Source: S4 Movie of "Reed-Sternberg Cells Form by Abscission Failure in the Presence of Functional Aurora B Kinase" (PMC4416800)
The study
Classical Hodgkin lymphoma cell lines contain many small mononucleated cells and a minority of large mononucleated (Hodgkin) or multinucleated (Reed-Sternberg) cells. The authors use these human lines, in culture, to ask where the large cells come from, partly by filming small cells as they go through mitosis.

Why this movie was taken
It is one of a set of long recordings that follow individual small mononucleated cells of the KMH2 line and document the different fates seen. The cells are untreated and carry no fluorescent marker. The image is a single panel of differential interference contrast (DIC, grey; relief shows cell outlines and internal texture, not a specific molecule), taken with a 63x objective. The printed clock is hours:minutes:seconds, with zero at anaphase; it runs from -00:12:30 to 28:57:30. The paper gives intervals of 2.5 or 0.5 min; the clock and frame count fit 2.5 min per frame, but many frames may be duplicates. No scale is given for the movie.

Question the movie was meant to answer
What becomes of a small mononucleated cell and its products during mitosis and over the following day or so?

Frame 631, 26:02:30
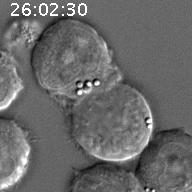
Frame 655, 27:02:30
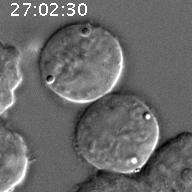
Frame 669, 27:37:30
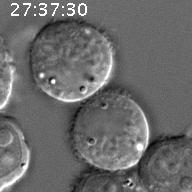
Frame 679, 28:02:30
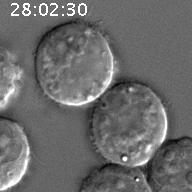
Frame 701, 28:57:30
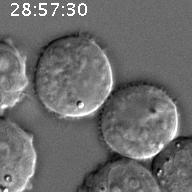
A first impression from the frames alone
Both sisters of one small cell stall before anaphase. Seen: the lower daughter loses her nuclear envelope by 25:37 and the upper by about 26:42. Neither elongates, furrows or re-forms a nucleus by 28:57, so the lower is held for over three hours and the upper for over two. Established: unattached kinetochores delay anaphase, and prolonged arrest can end in slippage, giving an enlarged or multinucleated cell, or in death. Inference: mitotic slippage in the second generation could be a second route to large cells, besides rejoining of daughters, but the film stops before any outcome. A stall in both sisters suggests a shared cause, such as an inherited centrosome or chromosome defect, a line-wide mitotic weakness, or accumulated light damage.

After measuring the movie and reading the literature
Filmed lymphoma daughters stall in their next mitosis
Both daughters of one filmed Hodgkin lymphoma cell enter their next division about a day later and have not separated their chromosomes when the film ends at least 3.2 and 2.2 hours later, as also happens to one unrelated daughter in a companion film; the cause was not tested and no giant cell is seen to form.

First, what could not be tested. There is no unexposed or late-start film, no spindle or checkpoint marker, and no frame after 28:57. My automatic shape test failed its positive control. The cause of the stall is therefore open, and the absence of anaphase rests on inspection by eye.

The stall itself is real. In S4, 2 of 2 daughters enter a second mitosis and do not leave it. The lower loses her nuclear outline between 25:32 and 25:42, the upper between 26:28 and 26:42. Both stay round with condensed texture; neither separates chromosomes, furrows or rebuilds a nucleus by 28:57. The waits are at least about 3.3 h and 2.3 h.

One partly cropped neighbour in the same field needs about 75-90 min from loss of its nucleus to two cells. The sisters take longer, but this is a single control.

The stall is not confined to this pair. In S1, one daughter enters mitosis near 28:50 and keeps recognisable chromosome texture for about 4.5 h; she is still round, smoother and smaller at 35:55, and may by then be dying. Her sister never enters mitosis. In S3 a cell spends almost eight hours in mitosis and dies. S2 and S5 are too short to tell. So 3 of 3 second mitoses that began on film were unfinished, from only two families.

Two ordinary causes fit about equally. Late in a long recording, light or medium may slow mitosis: the stalls began 25-29 h into the clips, the prompt neighbour at under 10 h. Against this, S1 dims only after its stall began, S3's place in the recording is unknown, and published light effects come mainly from blue or near-UV light. Alternatively, the line is slow by nature: 62% of fixed, unfilmed KMH2 mitoses are prometaphases, and 6.4% of filmed cells die after envelope breakdown. Against this, 88% of 250 filmed mitoses completed furrowing, and the fixed-cell proportions imply an average nearer 1-2 h, an inference. A defect inherited by both sisters remains possible but is not required.

The paper prints these cells (Fig 1A, 1D) and says the S4 sisters rounded up for mitosis at 31 h; the film clock says 25.6 and 26.6 h. It does not remark on the delay.

The first reader's observation is confirmed. Slippage as a second route to large cells is unsupported: 0 of 4 stalled cells slips, 1 dies, 3 are unresolved. The useful remainder is a caution about late fates in this dataset.

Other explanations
(a) Defect inherited by both sisters, about 0.15. For: 2 of 2 sisters stall, entering about 1 h apart. Against: an unrelated S1 daughter stalls too; in S1 only 1 of 2 sisters entered mitosis, so concordance cannot be tested there; DIC cannot resolve centrosomes or lagging chromosomes in the mother. (b) Slow but otherwise normal mitosis finishing soon after the film ends, about 0.15. For: both times are cut off and the upper is only about 2.3 h. Against: about 1.5-2.7 times the single control. (c) Mitotic slippage giving large cells, about 0.03 as the eventual outcome. For: established fate of arrested cells. Against: 0 of 4 stalled cells (2 in S4, 1 in S1, 1 in S3) is seen to slip; 1 of 4 dies and 3 of 4 are unresolved. (d) Not mitosis, or an imaging artefact, about 0.02. Against: envelope and nucleoli lost, rounding, condensed texture, different times in the two cells.

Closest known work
Nearest opened: PMC4416800 (the source). Same: KMH2, mitotic death, prometaphase-heavy fixed cells, and stills of these very stalled cells. Left as new: only the statement that these second mitoses (3 of 3 begun, 2 families) are still unfinished hours later. PMC10620154 (opened, passages): strong blue light prolongs envelope breakdown to segregation in human cells; differs by fluorescence light, RPE1 cells and no death. PMC12738901 (opened, passages): dose-dependent light-induced delay and arrest, mainly CHO; near-UV far more potent than 475 or 630 nm, and transmitted light was used to avoid damage, which weakens the phototoxicity reading here. PMC5432067 (opened, passages): small and giant Hodgkin cells; a subset of giant mononuclear cells not from re-fusion; no mitotic timing in the passages. PMC3006339 (search listing only, not opened): death versus slippage in drug-arrested cells. Rengstl 2013 not found by search and not read.

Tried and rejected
Watershed segmentation merged neighbours (diameters 104-112 px) and was discarded. The contour fit failed its positive control on dividing mothers, so it is not evidence against anaphase. Duplicate or spliced frames excluded at the decoded sampling of every second frame. Brightness was tested as a sign of failing conditions: it rises slightly in S4, and in S1 falls only after the stall starts, so it does not support conditions as the trigger. Searches found no measured mitotic duration for KMH2 and nothing direct on sister-correlated delay without drugs; an open-access title and abstract search cannot show absence from print.

